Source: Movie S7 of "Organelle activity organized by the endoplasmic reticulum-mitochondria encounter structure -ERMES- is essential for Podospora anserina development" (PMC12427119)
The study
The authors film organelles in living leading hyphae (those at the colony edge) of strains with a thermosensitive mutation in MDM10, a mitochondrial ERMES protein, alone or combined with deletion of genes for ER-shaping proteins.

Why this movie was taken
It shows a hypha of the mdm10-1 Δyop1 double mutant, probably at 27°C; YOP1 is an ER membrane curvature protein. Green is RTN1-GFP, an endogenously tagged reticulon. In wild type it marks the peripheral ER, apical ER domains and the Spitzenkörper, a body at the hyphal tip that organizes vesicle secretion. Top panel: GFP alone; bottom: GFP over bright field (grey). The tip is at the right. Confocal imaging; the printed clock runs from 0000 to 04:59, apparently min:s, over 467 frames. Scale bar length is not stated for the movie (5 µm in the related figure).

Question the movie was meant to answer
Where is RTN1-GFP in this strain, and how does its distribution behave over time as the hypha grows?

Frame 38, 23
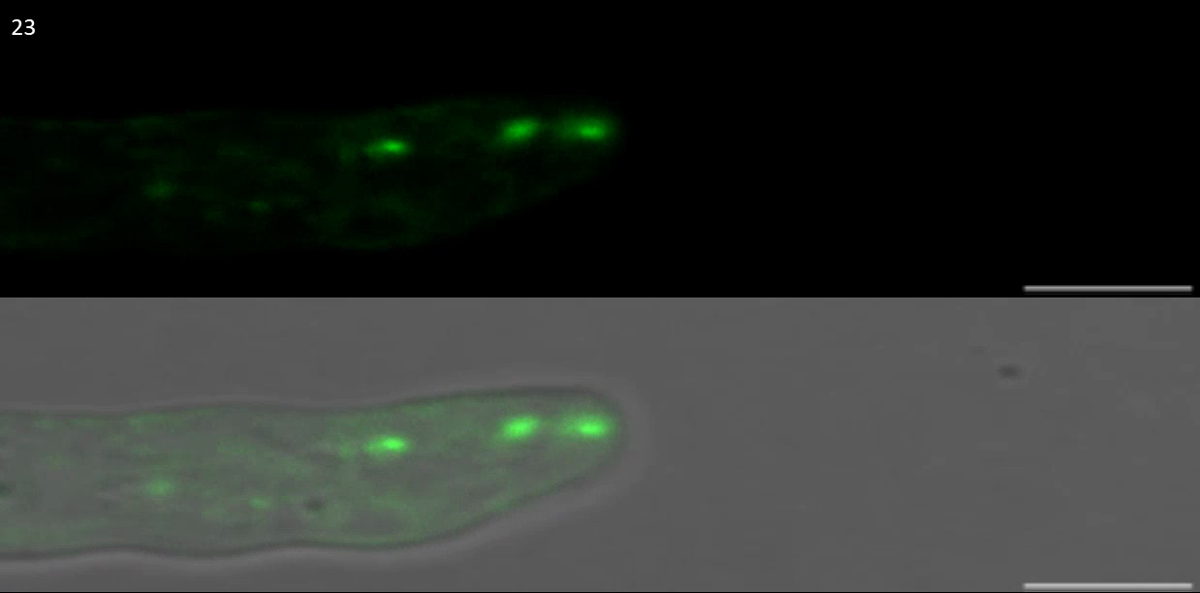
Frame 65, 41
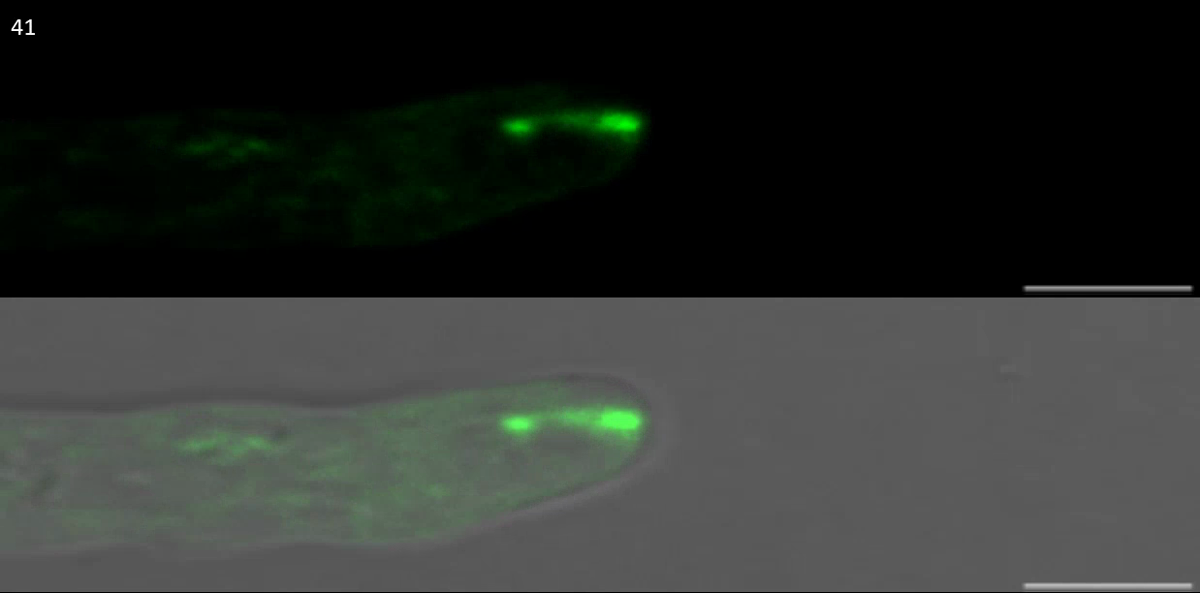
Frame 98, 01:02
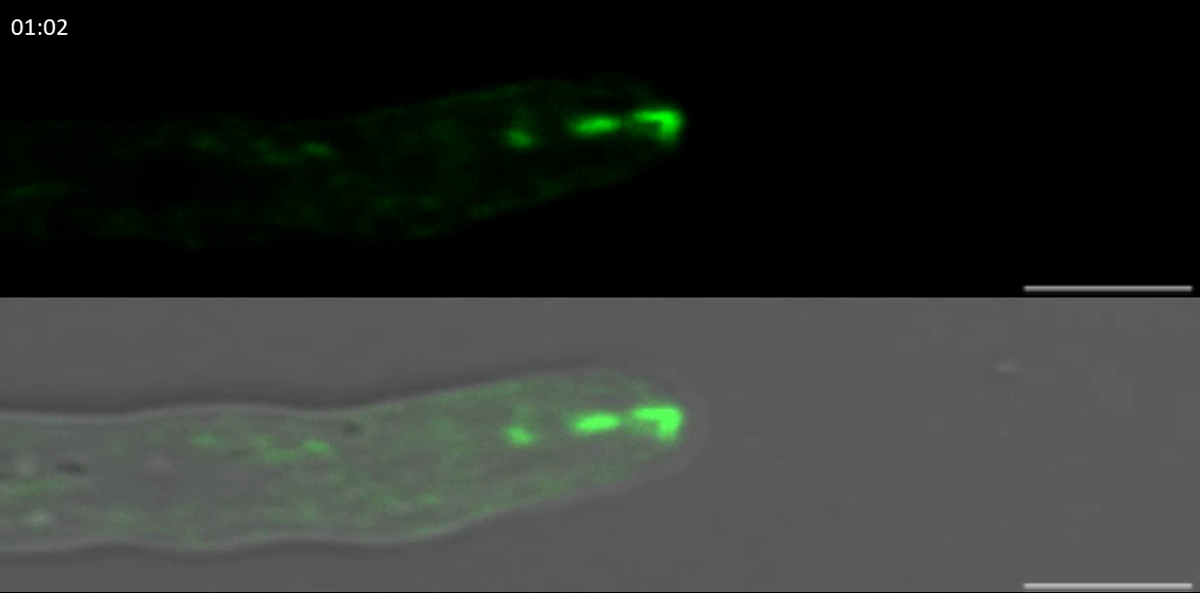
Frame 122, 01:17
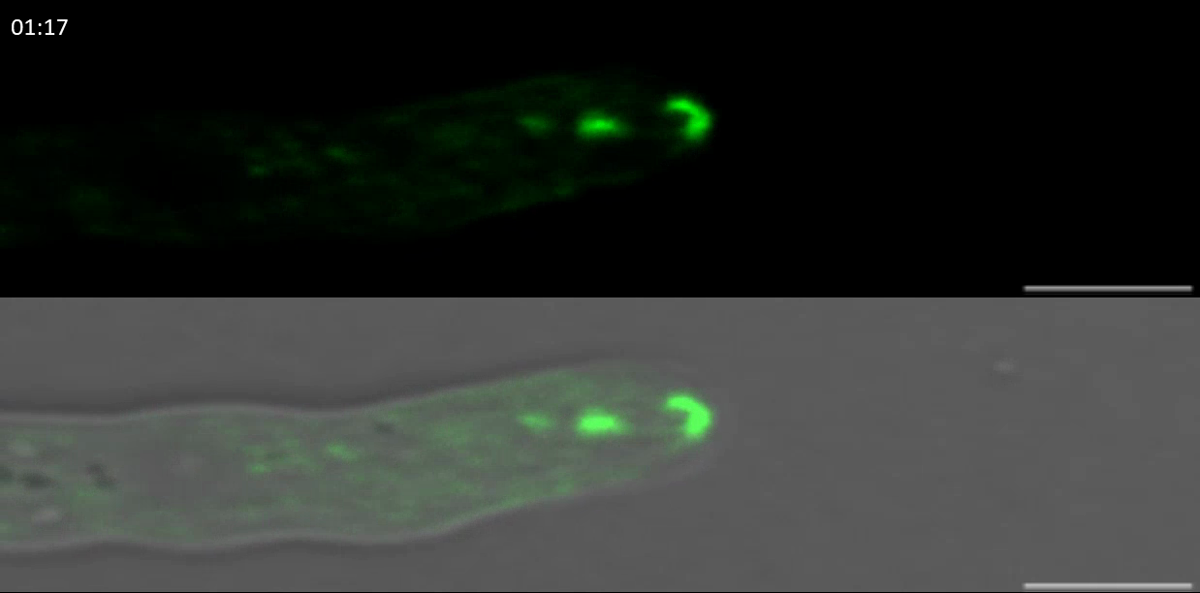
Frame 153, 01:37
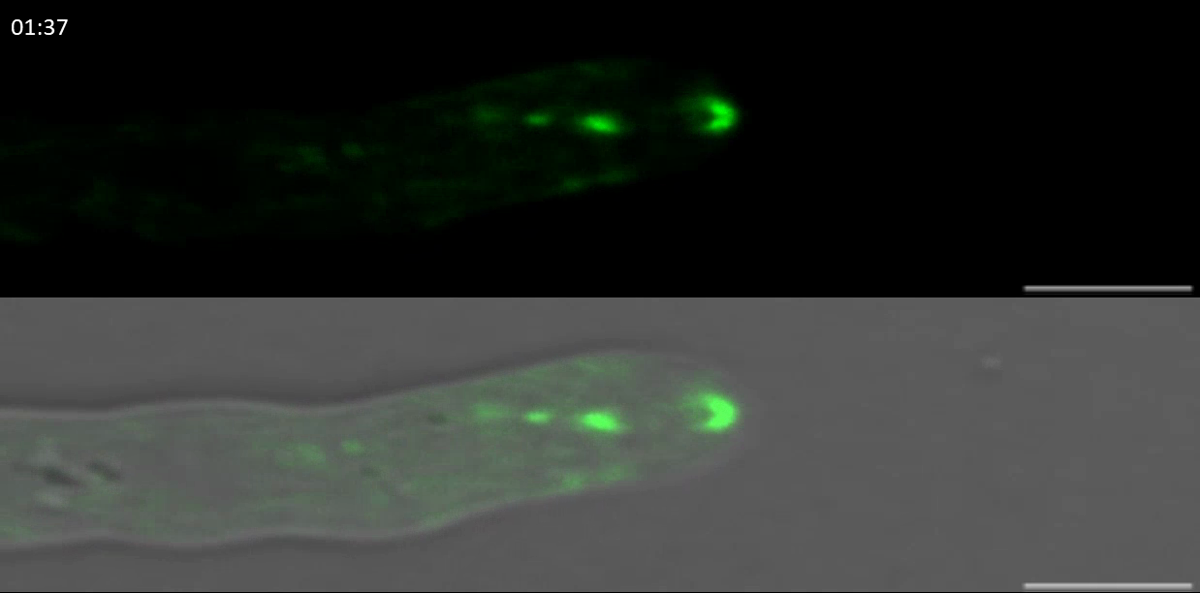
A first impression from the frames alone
Apical ER goes through irregular cycles of stretching, thinning and leaving a compact body behind. Seen: a rear part of the cap stops relative to the wall while the front follows the tip, a strand forms, thins and is lost, and a body remains, at about 00:16-00:23, 00:41-00:48, 01:02-01:12, 02:01-02:16, 03:25-03:44 and 04:04-04:18. The intervals are unequal. Inference: the ER is held both at the secretion site and at a subapical anchor, so tip growth itself stretches it. This could limit how much ER builds up at the apex. The background does not describe such cycling. A fine tubule below detection may still link the parts, and the first event was confounded by focus.

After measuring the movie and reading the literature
Tip ER sheds bodies, as paper already reports
In one growing fungal tip, pieces of reticulon-labelled membrane pinch off the apical cap four times and stay behind, which the paper already describes; in two events growth alone could open the gap, and in the other two the piece also moves backwards.

The RTN1-GFP cap at this hyphal tip does shed pieces. In four of the six listed events a rear lobe draws out, its link to the cap thins to background, and a compact body remains, all in steady focus, the last faint. In the first of these the link falls from 75 to 20 grey levels while separation from the tip grows from 2.5 to 3.4 µm.

The two events before 00:48 do not stand as separate cycles. The hypha goes out of focus and is refocused near 00:41, while the same rear body persists; the 'new' strand is better read as the old one returning to focus. Four unequal events in one hypha do not establish a cycle.

The proposed mechanism was that the rear part is held while growth stretches the strand. Tension, anchoring, membrane fission and any limit on apical ER cannot be tested in this movie. What can be tested is movement against the wall, after correcting a 54-pixel drift. The result is split. In two of four events the rear edge stays still, so tip advance alone could open the gap. In the other two the body retreats: by 1.1 µm in the event at 03:36, on every measure, and in a faint event where the amount is uncertain. Reference bodies in the same windows move forward by 0.2-0.9 µm, so drift is not the cause. The 03:36 body keeps retreating after its visible link has gone, which needs transport or recoil. My first, centroid-only analysis had suggested three retreating bodies; the rear-edge test showed one was merely compacting. Growth-driven stretching therefore remains a live partial account, but not a sufficient one.

Of three other movies, Δyop1 clearly shows strands drawn back and fragments separating, dimmer and less often. Wild type and mdm10-1 show rearward streams of patches, but bright apical ER hides any pinching.

The paper reports the core of this. It describes strands extending from the Spitzenkörper, with segments that 'separated from these strands while moving retrogradely', more profuse in this double mutant, citing this movie, and Figure 5C-E shows them. The supplementary figures show other organelles. Reticulon-dependent breakage of elongating tubules is known elsewhere.

What is added is small: timing for four events, and a wall-frame result of two stationary and two retreating bodies. It rests on one hypha, one optical plane and an assumed 5 µm scale bar.

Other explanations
1. Growth-driven stretching from a fixed rear point (first reader). About 30% as the whole account. For: E3 and E4 have stationary rear ends, so tip advance alone can open those gaps, and links thin as separation grows. Against: E5 retreats 1.1 µm, also after its visible link has gone, and E6 appears to retreat. No anchor is seen, and older bodies drift forward. Elastic recoil toward a rear anchor is not excluded for E5.

2. Bodies crossing the focal plane. Likely for the apparent loss and return in events 1-2; about 5% for E3-E6, which are seen continuous with the cap before separating. Slow out-of-plane movement is untested.

3. Stage drift. Rejected: corrected, and reference bodies move the opposite way.

4. Reticulon-driven breakage of an elongating tubule. Compatible with either mechanism; known elsewhere, untested here.

5. The structures are Spitzenkörper-associated membrane rather than ER. The authors leave their nature open.

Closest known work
PMC12427119 (source, opened): the nearest. Same movie; strands and retrograde detaching segments described. Left as new: timing of four events and the wall-frame result (2 stationary, 2 retrograde).
PMC8546617 (opened in part): same group; RTN1-GFP at the Spitzenkörper, apical ER compartments 'undergo fusion and division events accompanied by directional displacements along hyphae'. No mdm10 mutant; no strand pinching in the passages read.
PMC6876568 (opened in part): reticulon makes elongating ER tubules constrict and break. Drosophila, COS-7 cells and in vitro tubes, not a hypha.
PMC3691152 (abstract only): Aspergillus nidulans peripheral ER strands do not invade the tip dome.

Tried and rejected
My first claim that three of four bodies retreat (centroids): the rear-edge test showed E3 is compaction, so it is now two of four. Texture correlation for drift: unreliable, replaced by wall contours. Wall-tracing plots in a check fail in late frames; late drift uses another wall stretch, and the particle cannot check it after about frame 311. Duplicate frames: none. Cap intensity: uninformative because of clipping. Peak counting: body present in 100% (S7), 29% (S6), 100% (S5), 93% (S4) of usable frames; not a genotype test, as S4/S5 count ordinary apical ER patches and displays differ.

